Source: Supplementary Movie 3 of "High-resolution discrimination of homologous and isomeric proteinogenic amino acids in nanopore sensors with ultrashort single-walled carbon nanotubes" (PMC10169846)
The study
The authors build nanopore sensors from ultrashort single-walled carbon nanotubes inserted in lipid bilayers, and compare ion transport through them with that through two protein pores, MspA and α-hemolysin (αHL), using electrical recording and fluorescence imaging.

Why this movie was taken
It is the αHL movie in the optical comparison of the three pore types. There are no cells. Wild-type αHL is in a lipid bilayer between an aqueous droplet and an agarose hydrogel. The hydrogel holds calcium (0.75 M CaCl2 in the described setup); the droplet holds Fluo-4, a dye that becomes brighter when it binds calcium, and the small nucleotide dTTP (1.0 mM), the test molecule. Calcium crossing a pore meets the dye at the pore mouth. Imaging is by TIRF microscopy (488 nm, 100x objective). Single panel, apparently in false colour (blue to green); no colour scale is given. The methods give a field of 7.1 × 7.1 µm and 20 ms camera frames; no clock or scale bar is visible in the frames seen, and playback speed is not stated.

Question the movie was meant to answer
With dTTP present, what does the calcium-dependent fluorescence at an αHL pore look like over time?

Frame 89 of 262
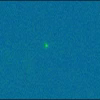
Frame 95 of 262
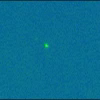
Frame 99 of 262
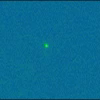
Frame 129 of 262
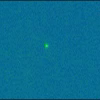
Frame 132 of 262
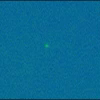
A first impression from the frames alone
Long high-flux plateau that ends in an abrupt, roughly twofold fall. Seen: Fluo-4 at the pore mouth is strong in every frame from 85 to 130, with one modest dip at 89. It then falls between neighbouring frames at 131 to about half and does not regain that level. The membrane signal barely changes at the step. Known: visits of small molecules to αHL are usually milliseconds or shorter, so at fixed dTTP they should average to a nearly constant flux in a 20 ms exposure. Inference: a slow process sits on top of any dTTP block. It could be a long-lived partly conducting form of αHL, a lodged blocker, or one of two nearly coincident pores closing. The abruptness argues against a depleted gradient, dye loss or bleaching.

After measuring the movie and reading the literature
Calcium glow at one pore switches levels
In one movie of one pore site, the calcium glow rose to about twice its usual brightness for 46 frames and then dropped back between two frames, too deep and too long a change to be single visits of the test nucleotide as the same paper measures them electrically; what caused it is untested.

What cannot be tested comes first. There is one αHL movie, one site and one excursion, with no current trace, voltage log, raw counts or dTTP-free movie. The cause of the step is therefore open.

The step itself is real. Light at the pore averages 42.6 grey units in frames 85-130 and 22.9 in frames 131-163. It drops from 37.2 to 21.4 between frames 130 and 131. A step fits better than a straight decline. Membrane background moves by only 0.2 units at that moment, and the spot keeps its width. Laser, focus and bleaching do not explain this. A change in applied voltage could, and would leave no other trace.

Three points soften the first description. The bright period also begins abruptly, and the light returns to near its earlier level, so this is a bounded visit to a brighter state. The plateau sags before it ends, so the last step is about 1.7-fold. Five single-frame jumps elsewhere or at the onset are larger; only the persistence is unusual. My first detector missed the fall because of the sag. Light ratios are also not flux ratios: colour was not linearised, and the dye calibration is straight only on a logarithmic calcium axis.

Ordinary dTTP visits are a poor explanation. The paper's αHL blockades average 9.0% and 0.22 ms; unbroken occupancy could not remove 42% of the current. Carrying this from current in KCl to light in calcium is inference.

Gating of one αHL is my leading guess, at about 40%, because abrupt closures are known in β-barrel pores including αHL mutants. Those shown for aerolysin are deeper and slower. Two adjoining pores are a serious rival at about 25%: the brightness is best described by two levels near 2:1, and the local position test gives shifts of about 2 SE. With drift removed there is no offset, but the test cannot see pores closer than about 0.3 pixel. A lipid defect, unstable pore or lodged blocker also remains possible.

Sustained falls of similar relative size occur 9 times in the nanotube movie and 3 times in the MspA movie, so slow switching is not special to αHL.

The paper supplies the movie and calls it dTTP blinking. The figures I viewed plot no αHL light trace with dTTP. It scores pores by their brightest frame, which here falls inside the excursion, at 2.3 times the median; the ratio is larger in the other two movies. The nearest paper opened is PMC12819157. What remains new is one optical example of a familiar kind of behaviour.

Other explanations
Two αHL pores at one immobile site, the second conducting only in frames 85-130: about 25%. For: two levels near 2:1; position shift across the fall 0.052 ± 0.025 px in x over 20 frames and 0.080 ± 0.036 over 10, about 2 SE. Against: after removing drift the offset is 0.010 (x) and -0.015 px (y), against circular-shift SDs 0.072 and 0.043. Power: a simulated equal second spot 0.3 px away moves the centroid by 0.143 px, about the detection limit; so adjoining pores within roughly 0.3 px (about 20 nm, if 100 px = 7.1 µm) cannot be excluded, and width has no power below 1 px.
Lipid defect or unstable, incompletely formed pore: about 15%. For: wandering brightness. Against: fixed spot. Not testable.
Lodged blocker or contaminant causing the low state: about 10%. For: γ-cyclodextrin gives second-scale optical blocks in this device. Against: the pore would be blocked for about 82% of frames.
dTTP block as captioned: about 3%; depth and duration wrong unless calcium conditions change them greatly.
Unlogged change of applied voltage: about 3%; pixels cannot exclude it, since only pore light need change.
Imaging or file artefact: about 4%. Laser or dye change excluded by background, focus by width, bleaching and depletion by an abrupt rise and fall to the earlier level.

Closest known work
Nearest: PMC12819157 (opened). Same: abrupt spontaneous conductance loss in β-barrel pores, αHL mutants included. Differs: electrical, 1 M KCl, sweeps for αHL, aerolysin closures deeper than 90%. Its reference list includes Menestrina 1986 on divalent-cation, voltage-dependent inhibition of α-toxin channels (title only, not opened).
PMC10086847 (opened): optical single-channel recording with Fluo-8 in droplet bilayers; perfringolysin O conducts stably, light linear with voltage; no slow switching in the parts read.
PMC4562663 (opened): calcium light from single amyloid pores shows several permeability levels; different pore, oocyte membrane.
PMC10719886 (opened): αHL with fluorescence and current; mentions infrequent gating; different optical signal.
Left as new: one optical example at one αHL site with dTTP and calcium, not a new phenomenon.

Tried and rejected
Common optical change: rejected (background). Gradual decline: rejected by step fit, though a sag precedes the step. Two separated pores: no drift-corrected offset, but no power for adjoining pores. Many discrete levels: withdrawn, two-level mixture preferred; the mixture ignores time order. Internal reference spot: none, other maxima are border features. First fall detector: 0 hits in this movie, reported above. Playback time: not the camera clock, given repeated frames. Literature: 10 searches of titles and abstracts in open papers; none found an optical αHL record like this, which is weak evidence of absence.

